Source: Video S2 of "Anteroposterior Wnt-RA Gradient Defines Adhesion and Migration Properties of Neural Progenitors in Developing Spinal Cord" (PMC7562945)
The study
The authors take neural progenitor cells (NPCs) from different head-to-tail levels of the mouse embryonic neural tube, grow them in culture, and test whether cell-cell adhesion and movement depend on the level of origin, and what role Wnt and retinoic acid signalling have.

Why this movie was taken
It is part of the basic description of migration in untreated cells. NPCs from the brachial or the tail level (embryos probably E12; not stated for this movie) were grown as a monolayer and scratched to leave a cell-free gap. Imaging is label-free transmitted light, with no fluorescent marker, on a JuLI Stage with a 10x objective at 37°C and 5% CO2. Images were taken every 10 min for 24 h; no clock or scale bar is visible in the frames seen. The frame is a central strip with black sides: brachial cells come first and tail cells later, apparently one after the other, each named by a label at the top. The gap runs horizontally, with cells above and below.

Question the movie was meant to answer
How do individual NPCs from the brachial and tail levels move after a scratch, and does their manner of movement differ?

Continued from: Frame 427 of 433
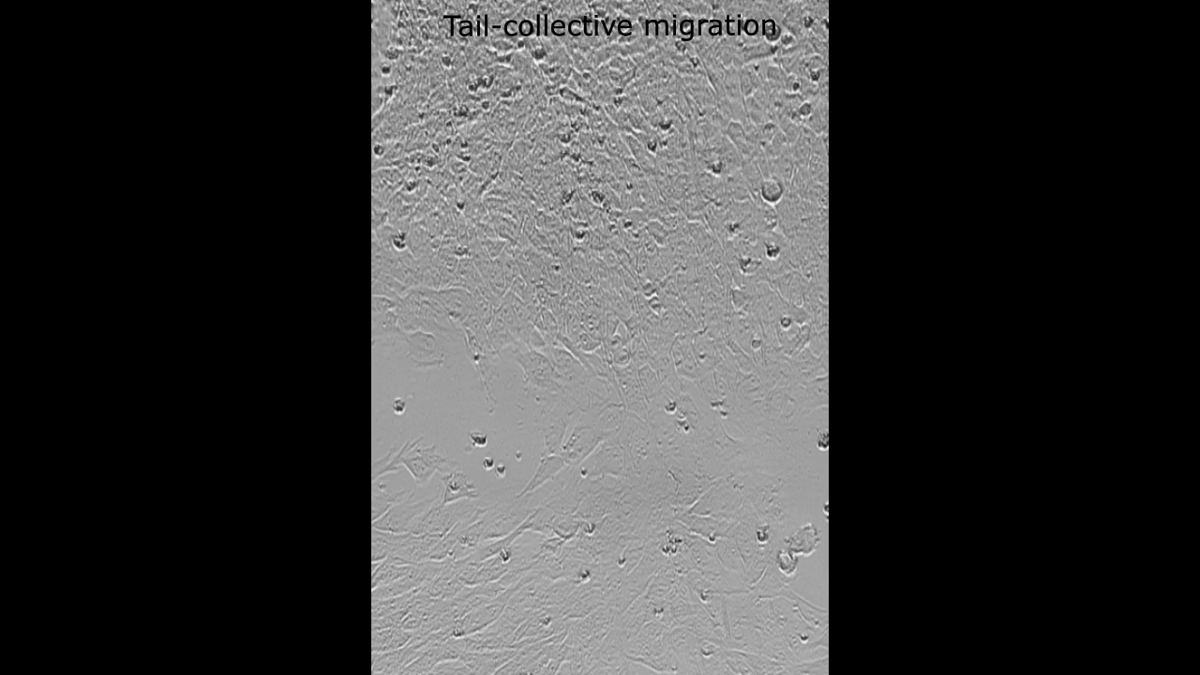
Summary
Neural progenitors crawl into a scratch by protruding and gripping the substrate, while their cell-cell contacts decide whether neighbours follow. Times are approximate: each culture's half holds 36 distinct images, about 40 min apart if it spans 24 h. Rounded cells that become pairs one image later fit that pace, since cultured spinal progenitors show two daughters within about 30 min [PMC6078350]. Brachial cells begin with a loose border and a clump behind it. Over about 0–6 h they move with little direction. By 12 h (frame 109) separate spindle-shaped and multipolar cells step ahead, and by 18–23 h they form a branching network whose links repeatedly form and break. The bare area shrinks by roughly half and the gap stays open.

Tail cells start (frame 217) as a more continuous layer with a few cells ahead. The upper border advances as a connected sheet, fastest in the first 6 h (to frame 271), when it covers about a fifth of the gap, then more slowly as it overtakes those cells and fills its bays. By about 23 h (frame 427) opposing fronts meet mid-gap, leaving bays; some 85% of the bare area has gone. Cells of both origins round up, probably to divide. Stronger or more durable junctions in tail cells would explain the contrast, but no adhesion molecule is visible.

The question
The manner of movement differs. Brachial progenitors move mainly as individuals: they leave the border, make brief contacts and lose them (frames 55–211, especially 109 and 163). Tail progenitors advance mainly as a sheet, with leaders attached and stragglers reabsorbed (frames 271–427). The difference is not absolute, since one tail cell drifts ahead between about frames 337 and 400 before the sheet catches it, and the sparse lower tail border stays loose.

The movie answers the descriptive question clearly for these two fields, but only partly for the levels of origin: it shows one field each, with unequal density and gap width, and the on-screen labels already name the outcome. It does not test Wnt or retinoic acid.

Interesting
First, a brachial clump keeps a packed core while nearby cells scatter (frames 1–211). Brachial cells may include a more adhesive subpopulation, or crowding may preserve contact. I am confident of the coexistence, not the cause. Staining for N-cadherin and progenitor or neuronal markers, and replating clump cells at low density, would help separate these.

Second, the isolated brachial cell near the lower border changes shape repeatedly and gains little ground even when neighbours reach it (frames 1–109), whereas another cell carries a granular body from the lower side well into the gap (frames 115–187). Persistence may therefore vary from cell to cell rather than depend on contact alone. These are two cells, so confidence is low. Tracking persistence in many isolated and touching cells from both levels, plus a Rac activity reporter, would test it.

Third, tail cells round up within the sheet and at its edge, then flatten without lasting holes (frames 271–427). Junctions may persist through mitosis, helping cohesion, but this is not a given: fly pseudostratified epithelia lower E-cadherin as cells round up [PMC7132200]. Confidence is moderate for division, low for junctions. A histone marker with labelled cadherin, and a division block, would test both that and proliferation's share of closure.

